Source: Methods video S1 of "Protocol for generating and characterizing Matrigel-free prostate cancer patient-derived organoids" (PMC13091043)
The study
A methods paper on growing organoids from prostate cancer patients' tumour tissue. Tissue is digested to single cells, which are cultured without Matrigel in ultra-low adherence plates; the organoids are then characterised by histology, immunofluorescence and single-cell RNA sequencing.

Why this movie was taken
It demonstrates a handling step at the start of preparing organoids for single-cell RNA sequencing. An organoid culture well is viewed under a brightfield microscope while an operator works in it with a wide-bore pipette tip (for example P1000), the large dark-rimmed tube in view. The well holds organoids as well as single cells that did not form organoids and dead cells. There is no fluorescent marker; colours are those of the brightfield image. Single panel. The patient sample, passage, frame interval, playback speed and scale are not stated, and no clock or scale bar is visible in the first and last frames.

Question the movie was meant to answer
How is a wide-bore tip used in the well, and what happens to the organoids and to the single cells as it is used?

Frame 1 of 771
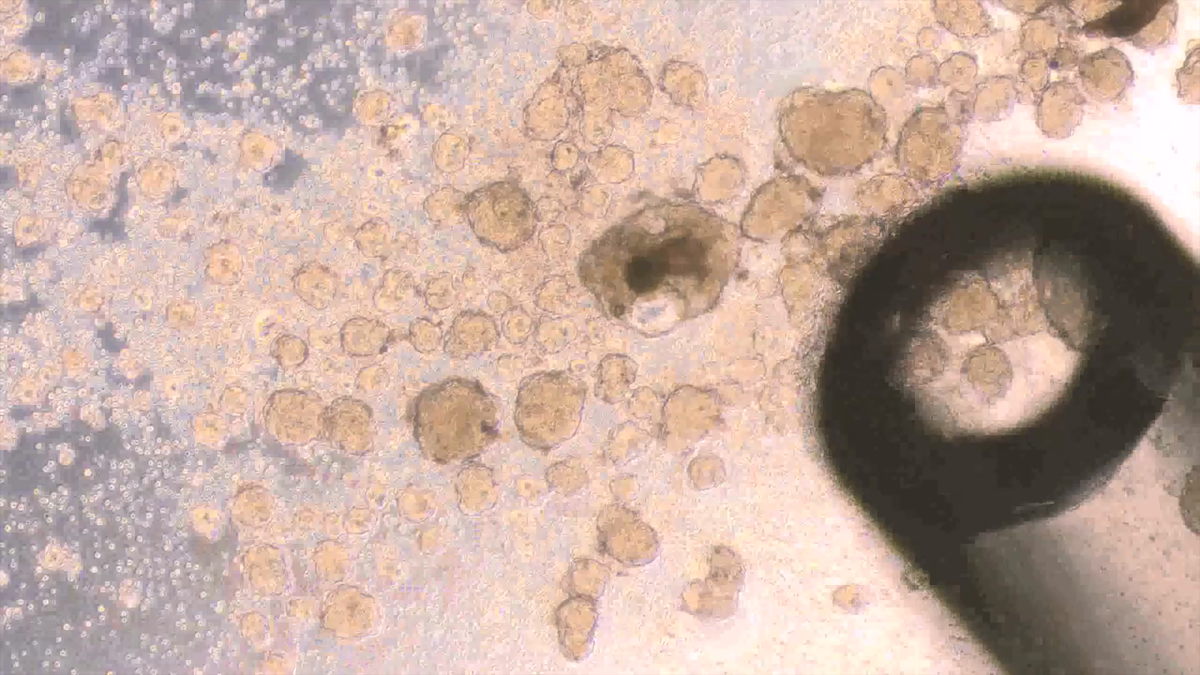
The well holds prostate tumour cells that have sorted themselves into two populations. Some have joined into organoids, compact and mostly rounded multicellular bodies of widely varying size. Between them lies a dense carpet of small, bright, separate particles, the single cells that never assembled, mixed with dead cells; brightfield alone cannot say which are alive. In other epithelial cultures, E-cadherin junctions hold such aggregates together, and without Matrigel on a low-adherence surface, cells can cling only to each other, so organoids should rest loosely on the bottom.

The largest bodies look darkest because thicker tissue passes less light. One has a very dark centre and a clear pocket at its edge, perhaps a necrotic core and a lumen or cyst, though trapped debris could look similar. Several organoids touch in chains and clumps, which may be fusing or merely settled together.

The wide-bore tip already stands among them, its opening several organoid diameters across, with a few intact organoids visible within its rim, either inside it or beneath it. The movie will test whether gentle flow can move organoids without shearing their junctions, and whether it separates them from loose cells, whose debris would contaminate single-cell RNA sequencing.

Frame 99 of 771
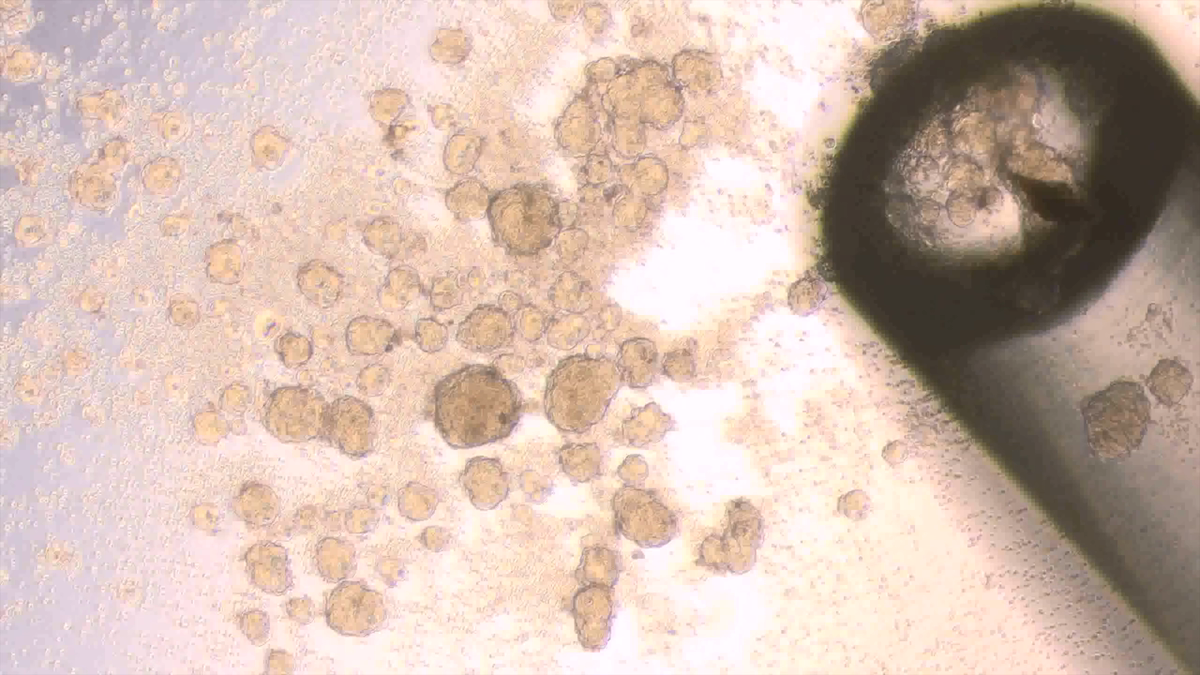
The organoids nearest the tip are being sucked up, and they let go of the well floor readily, as expected of aggregates held cell to cell with no matrix beneath them. The large body with the dark core is the clearest capture. It slid to the rim, was hidden under it, came into view within the opening with its outline still whole, then vanished as a brown blur crossed the tip's shaft, almost certainly that organoid travelling up the bore. The big smooth organoid near it had gone earlier.

Loose cells went with them: bare floor now lies where both had been, so suction has not separated the two populations here. Organoids bordering the gap edged toward the tip, while distant ones barely moved, as expected if flow weakens with distance.

The remaining organoids keep their outlines, with no visible shedding, though damage inside the bore cannot be checked. A dark, angular clump, perhaps debris, has shifted into the opening among crowded organoids as the tip moved over that group. Organoids seen through the shaft stay put as the tip moves, so they probably lie beneath it.

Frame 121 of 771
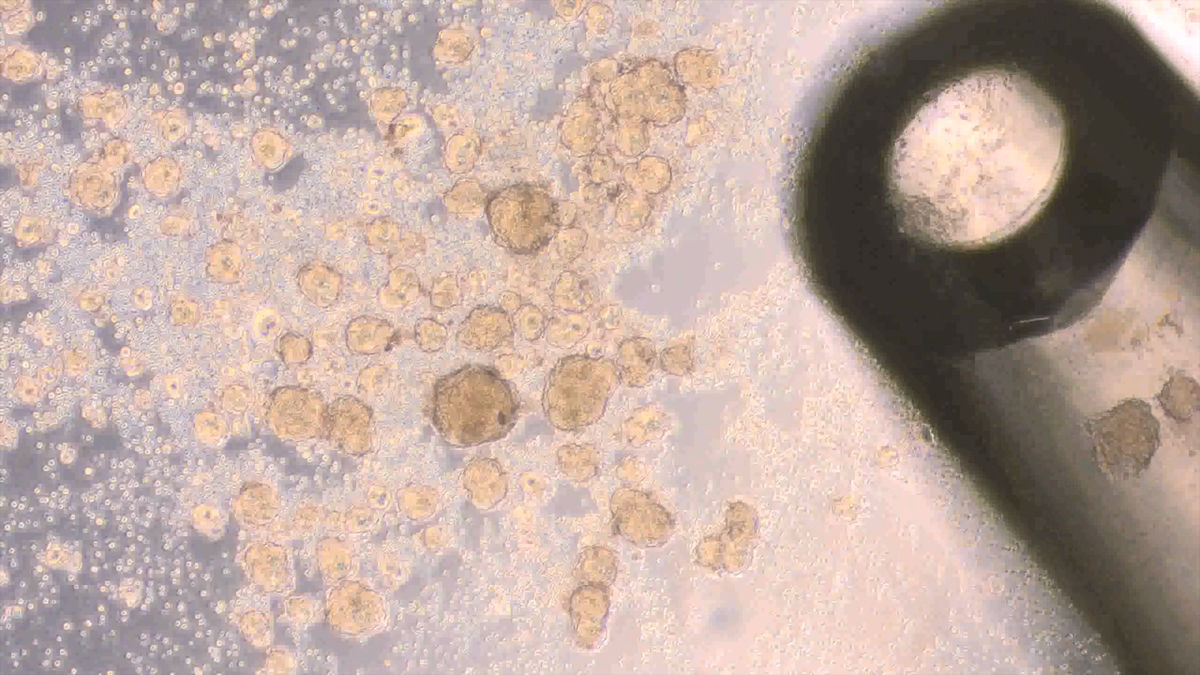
The organoids crowded at the mouth have left it within a few frames, most likely drawn up the bore. The pile blurs and clears along with the dark angular clump, single organoids then appear in the opening, and now only fine granular material remains there. Out-of-focus brown patches farther up the shaft are probably captured tissue in transit. The organoid beside the rim has disappeared too, either taken in or hidden by the shifting tip.

The organoids seen briefly in the opening keep rounded, continuous outlines, so their cell-cell junctions apparently withstand entry; any damage higher up cannot be seen. Organoids across the rest of the well hardly move, which fits suction that acts only close to the mouth.

Many loose cells remain on the floor, and some may still lie in or below the opening, so clearing organoids does not clear single cells. Their sudden sharpness reflects altered illumination, not cells newly shed, and the patch stripped earlier remains bare.

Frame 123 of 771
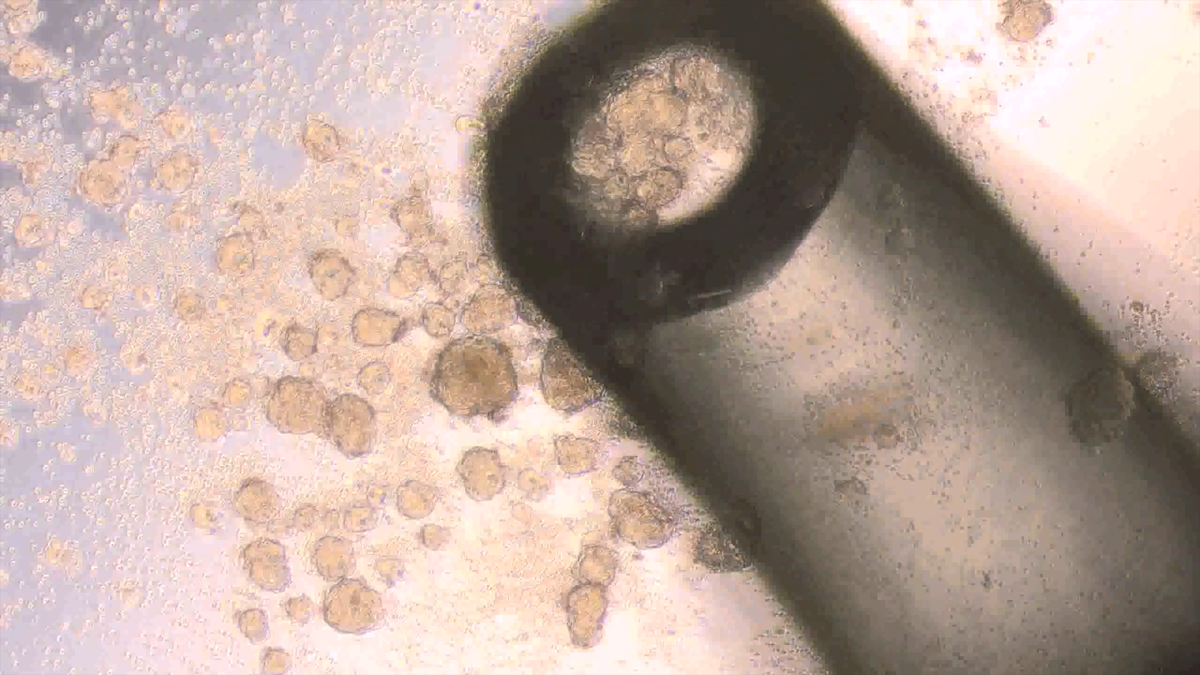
The tip has moved onto the dense organoid group beside the stripped patch, and suction is again pulling tissue toward its mouth. Several rounded organoids now crowd the opening, either entering it or still beneath it. The tip covers the floor where the rest of that group lay, so those organoids may be aspirated or only hidden. The largest dark organoid, still in plain view beside the shaft, has slid toward the mouth by a little under half its diameter, while those lower in the well barely moved, so the pull still fades with distance. It slides as a whole body with no obvious fragmentation, so its cell-cell adhesion probably exceeds its hold on the floor.

The two clear bodies seen through the shaft lie beneath it, since one now emerges beyond its edge. The blurred brown patch instead travels with the tip, which supports captured tissue inside the bore.

Behind the tip the floor is nearly bare, with scattered loose cells and one organoid, so suction probably collected both populations there.

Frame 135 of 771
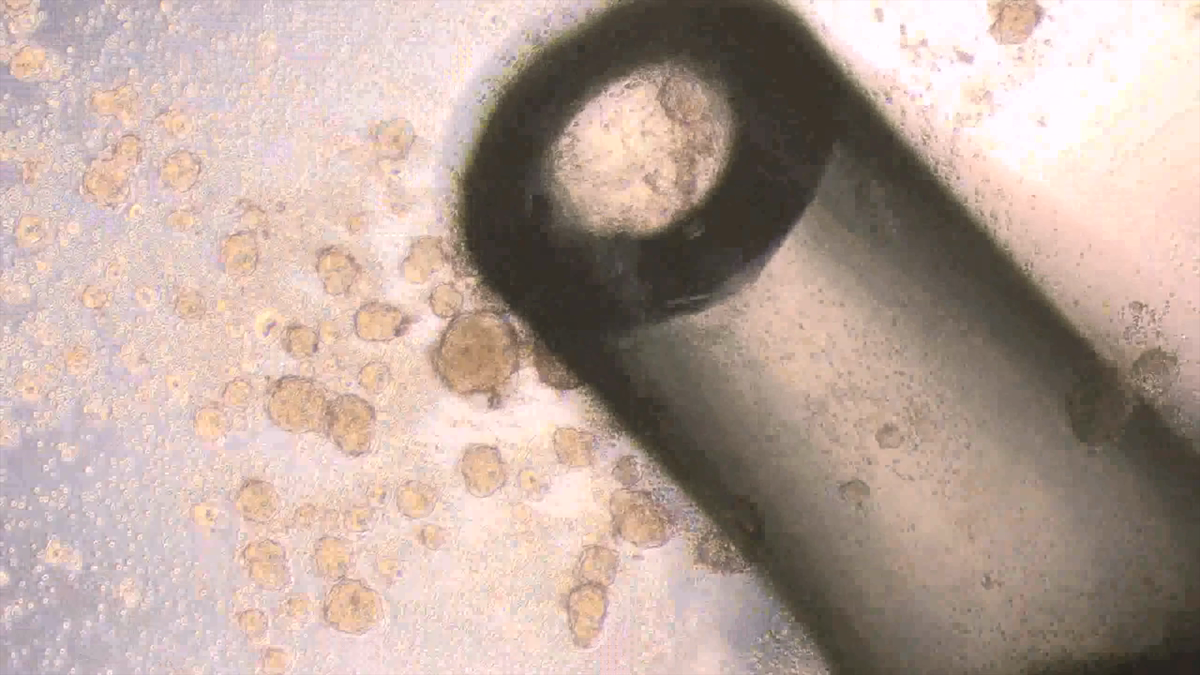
The organoids packed at the mouth are cleared within a few frames, most likely carried up the bore; the recording repeats each picture for several frames, so the exact speed cannot be read. A dark brown mass crosses the opening as they clear, probably several organoids overlapping in transit, leaving one rounded organoid and fine granular material. The blurred patch in the shaft vanishes at the same moment, and a sharp organoid beneath comes into view, which supports the patch being captured tissue that flow moved onward.

The pull reaches the nearest neighbours: an organoid ahead of the rim slides toward it by about two of its own diameters, and the large dark one moves a fraction of a diameter as the tip wall meets it. Both stay whole. The organoid beside it is repeatedly covered and uncovered by the tip, so it was not aspirated. Organoids farther off hardly move.

The sliding organoid leaves the loose cells behind it in place, along with the edge of a bare patch it had been lying next to. So at this distance flow moves an organoid more readily than single cells on the floor, probably because the organoid stands higher in faster fluid. Only closer to the rim do loose cells thin out too.

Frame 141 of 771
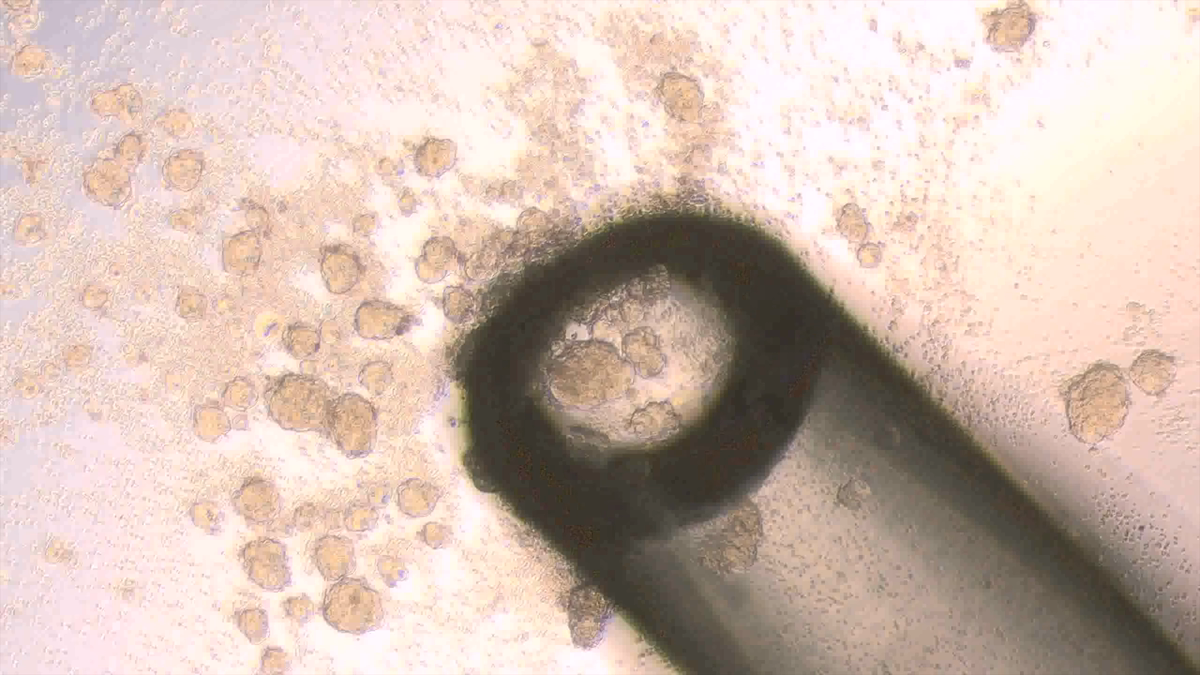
Suction now appears to be gathering a second group of organoids at the mouth. The floor the departing tip uncovers holds loose cells and only the one rounded organoid last seen in the opening, so that one had lain beneath, while most of the crowded group above has really been aspirated.

As the tip shifts on, a large organoid fills part of the opening with smaller ones and a clump around it. It is most likely the half-hidden neighbour of the large dark organoid, because it sits where that neighbour lay on the floor; the dark one itself is now covered by the rim. Neither need have entered the bore. Each visible organoid keeps a complete outline, so junctions seem to be holding.

The organoid well ahead of the rim slides about another diameter inward, while most others stay put. The loose cells look streaked and the bare patches brighter, but the larger patches were already there and patches of single cells that can be followed keep their places, so this is mainly the changed lighting. Organoids near the mouth are still the ones that respond.

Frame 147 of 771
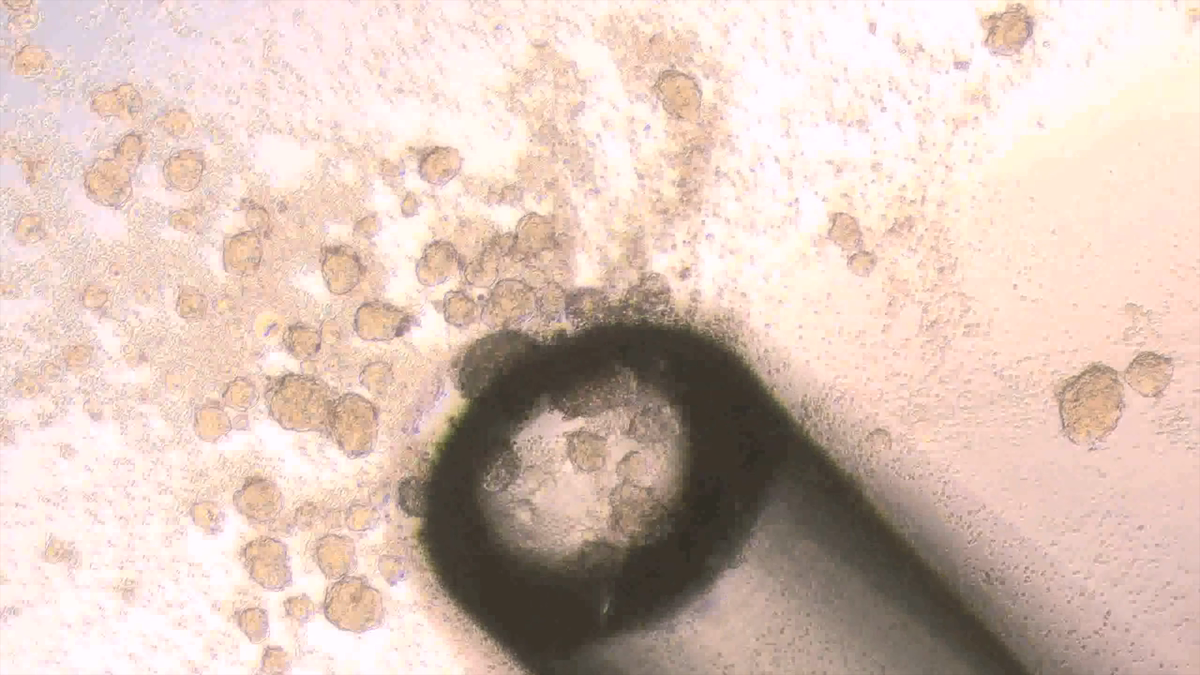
As the tip moves deeper into the well, a different set of organoids occupies its mouth because a different stretch of floor now lies beneath it. The large organoid that filled the opening was probably not drawn up: a large, shaded body remains at nearly the same place, now beneath the upper inner rim. The large dark organoid, which the rim had covered, now sits half exposed outside it, also close to where it lay before. Disappearance from the opening is therefore not proof of capture; here the tip moved and both organoids stayed on the floor.

Several organoids come into view behind the advancing rim, including a granular clump close to where one lay in the opening before, which was thus probably on the floor as well.

Organoids on the sparse side of the well drift slightly toward the tip, while most on the crowded side stay still, so the pull is weak and uneven. Fine loose cells still border the rim. The organoids that can be seen clearly remain whole, with no visible shedding.

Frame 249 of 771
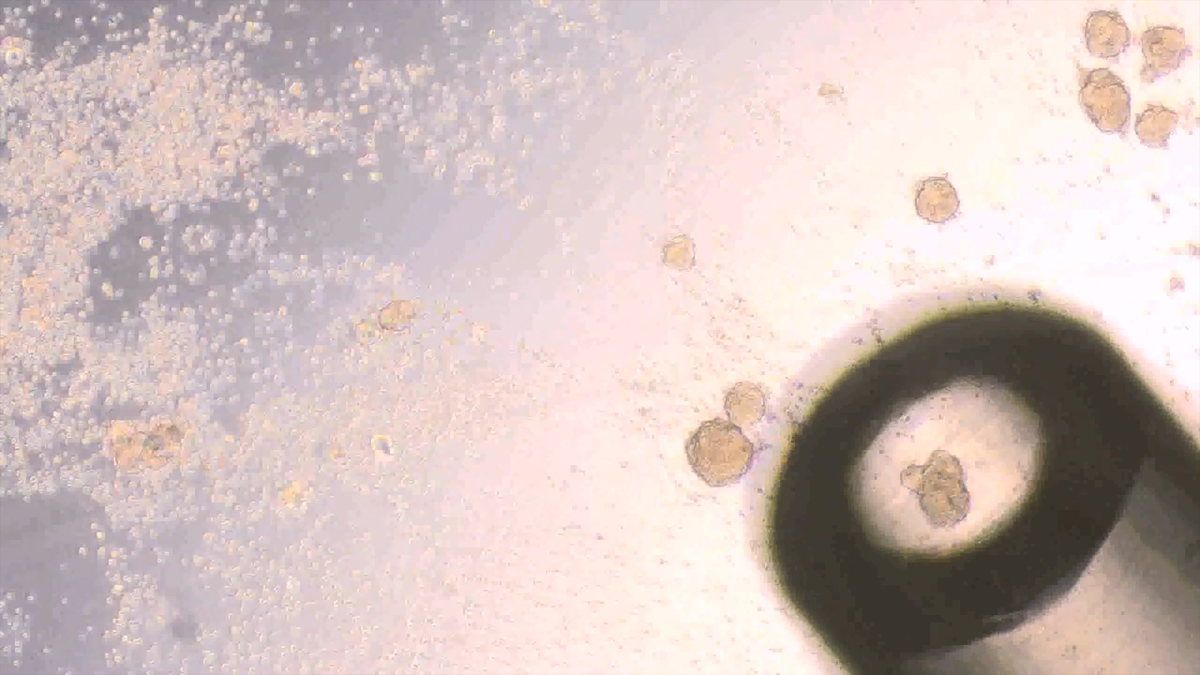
Suction has now taken most of the crowded organoids while leaving many loose cells behind. They first packed around and within the mouth, with the large dark-centred organoid and its large neighbour now both inside the opening, then largely disappeared as the tip swept through, so most were probably aspirated; a brown patch shows in the shaft as the mouth clears. Distant organoids stayed put as landmarks, so this clearance came before the field moved.

Single cells still carpet the cleared side, though with bare gaps. Organoids probably feel more drag because they are larger and stand higher in the flow, whereas single cells sit in slower fluid along the floor. Removal here favours organoids, though incompletely.

The view then moves to a sparser area, so the organoids newly seen there were probably already present rather than dispensed. A lobed clump, perhaps several organoids touching, lies within or beneath the opening, and a whole pair sits beside the rim. None visibly breaks up.

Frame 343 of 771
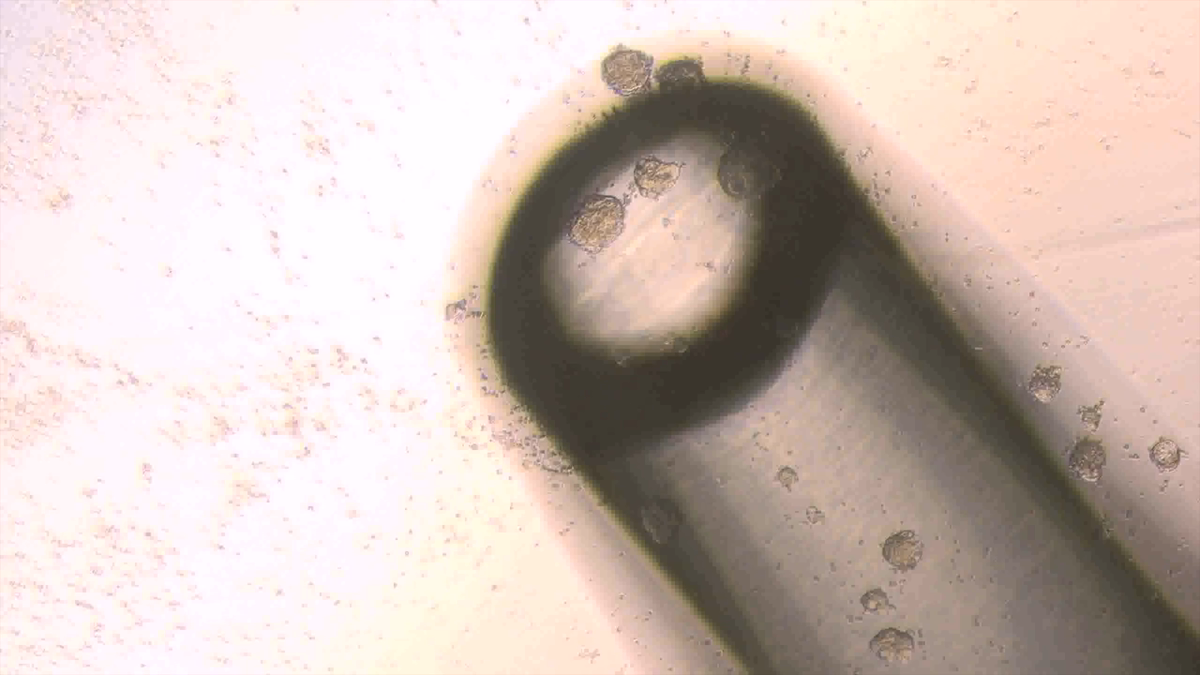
The organoids around the mouth are collected in two stages here, and being framed by the opening does not mean being captured. The pair beside the rim first appeared inside the opening, yet kept its place on the floor and later re-emerged outside the tip. Then suction took hold: the two touching organoids slid together from the rim into the mouth, more than two diameters of the larger one, and vanished together a few frames later, leaving fine particles. Two nearby single organoids, which had crept inward by up to about one diameter, were soon missing from newly uncovered floor, so most of this group was probably aspirated.

The tip has since moved onto the isolated cluster. One organoid has slid about a diameter into the opening while its neighbours shifted only slightly. A narrow gap had separated them beforehand, so close organoids respond separately while the touching pair moved as a unit. As that organoid set off, it left behind a tiny clump that had rested against it, perhaps loose cells or debris.

Organoids beneath the shaft and beyond it mostly hold position, so flow remains local. Loose cells gather along the rim, but many stay scattered on the cleared floor, supporting incomplete enrichment of organoids. Visible organoids otherwise remain whole, although the bore's contents cannot be checked.

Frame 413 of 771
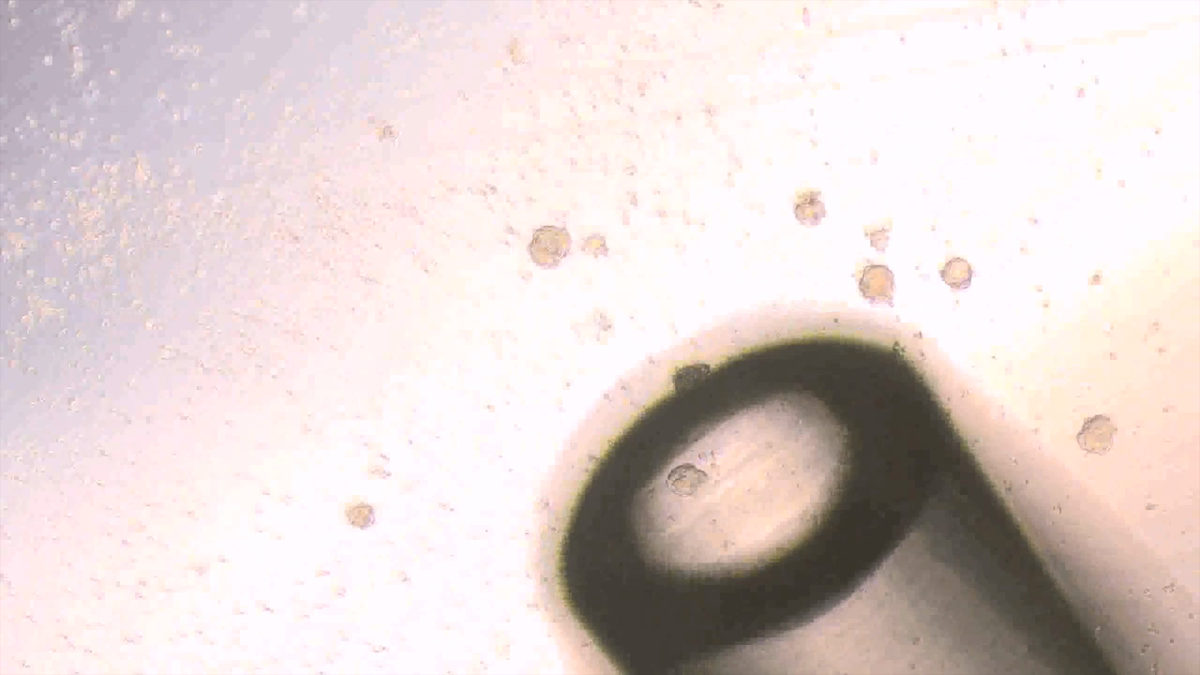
The isolated cluster is now mostly collected, in a slow gathering phase followed by rapid uptake. Two organoids framed by the opening were still on the floor, since the shifting tip left them outside its rim. Suction then resumed: organoids that had lain just outside disappeared from their places while three gathered, touching, under the mouth. They stayed there briefly with rounded outlines, then vanished together, leaving fine particles in view.

When the tip backs away, the floor they occupied holds no organoids, so they were probably aspirated. One organoid of similar size lies a short way off, either hidden under the rim until now or missed by the flow.

The organoids seen through the shaft reappear in the same places as the tip withdraws, confirming they lay beneath it and that the pull acts only near the mouth. Loose cells remain scattered over the cleared floor, so organoids are again enriched but not purified. The tip now stands over the next, sparser organoids, all apparently intact.

